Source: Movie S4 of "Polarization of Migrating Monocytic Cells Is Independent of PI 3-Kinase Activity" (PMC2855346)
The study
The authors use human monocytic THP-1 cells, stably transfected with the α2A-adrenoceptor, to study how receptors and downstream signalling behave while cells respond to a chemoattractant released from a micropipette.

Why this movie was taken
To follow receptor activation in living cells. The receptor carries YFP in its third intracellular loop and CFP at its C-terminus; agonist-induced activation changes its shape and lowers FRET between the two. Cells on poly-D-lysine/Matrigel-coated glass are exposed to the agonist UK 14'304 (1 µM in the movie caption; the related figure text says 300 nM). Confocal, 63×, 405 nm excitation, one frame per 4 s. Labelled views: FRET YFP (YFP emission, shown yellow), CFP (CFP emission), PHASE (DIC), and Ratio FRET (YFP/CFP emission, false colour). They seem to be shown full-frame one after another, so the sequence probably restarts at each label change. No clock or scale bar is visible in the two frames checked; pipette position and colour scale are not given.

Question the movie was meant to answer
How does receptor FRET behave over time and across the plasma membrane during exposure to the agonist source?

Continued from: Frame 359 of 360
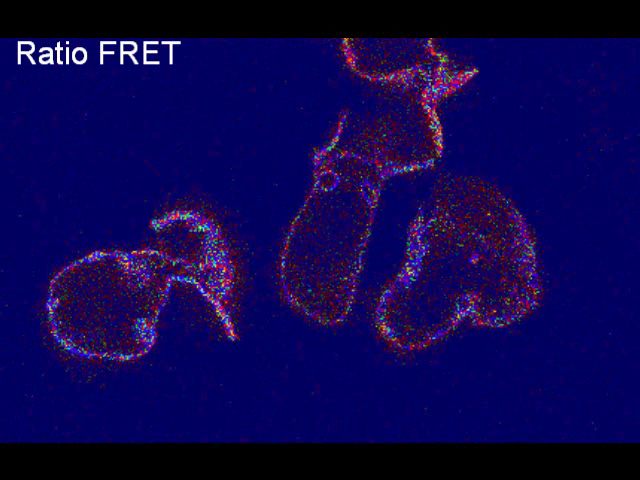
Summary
THP-1 cells carry α2A-adrenoceptor over their whole surface, where agonist makes it activate Gi. The four views replay one episode of about 2.5 minutes.

At 00:00 the cells are round but already lightly ruffled, and one pair is separating by 00:12. The agonist pipette appears at 00:20. Within about 24 s the cells throw out folds and spikes on several sides. From about 00:48 to 02:08 competing protrusions are resorbed or merged and each cell builds one front, broadly toward the pipette or its earlier position. The right-hand cell makes a new front once the pipette has moved to its far side by 01:20. By 02:32 the fronts are wide, thin, granule-poor sheets, while the rears have barely advanced. The receptor ratio falls around all rims throughout.

Gβγ and Rac probably drive the fronts, and Rho–myosin contraction the rears, but none was imaged here. A companion movie shows a PIP3 reporter gathering at fronts, yet primary monocytes polarise and migrate with PI3K blocked (PMC3355119), so PI3K may mark the front without being needed. Receptor stays at both front and rear.

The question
The movie answers partly. In time, the YFP/CFP ratio falls almost steadily from the first image, already by about 5–13% before or as the pipette appears, and by about 30% at the end, without plateau or recovery. YFP dims while CFP stays level. Similar α2A sensors change by no more than 5% with full agonist (PMC6123785), so bleaching probably dominates. Activation probably occurs, given the cells' response, but its onset and duration cannot be separated here; the right-hand cell's faster fall before 44 s is the best hint of it.

In space, no cell shows a lower ratio at its front. Front and rear are about equal in the middle cell, differ by about 4% in the right-hand cell, and the isolated cell's front is about 12% higher. This argues against activation confined to the front and fits direction being set downstream. There is no colour scale, bleaching control or washout, and agonist may have leaked early, so a shallow gradient remains possible.

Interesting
1. The middle cell keeps its front where the pipette had been, while the right-hand cell builds a new one toward the moved tip. Front stability may differ between cells, or local agonist may differ. I am fairly sure of the shapes, unsure of memory. Test: step the pipette while imaging a tracer dye with a Rac reporter, with and without PI3K inhibition.

2. Receptor-lined rings persist in the middle cell's neck and match clear, round compartments in transmitted light. They may be macropinosomes carrying receptor inward behind the front, or deep cups; the isolated cell's arm ring proved to be an open fold. Confidence is moderate. Test: fluid-phase dextran, z-stacks and macropinocytosis inhibitors.

3. The fourth cell keeps a higher ratio (about 0.65 against 0.51–0.56) although it extends a front. It entered the scanned field late, so it may simply be less bleached; weaker activation or different expression are alternatives. Confidence is low. Test: image cells without agonist at the same laser dose, use a binding-dead receptor sensor, and calibrate FRET by acceptor bleaching.

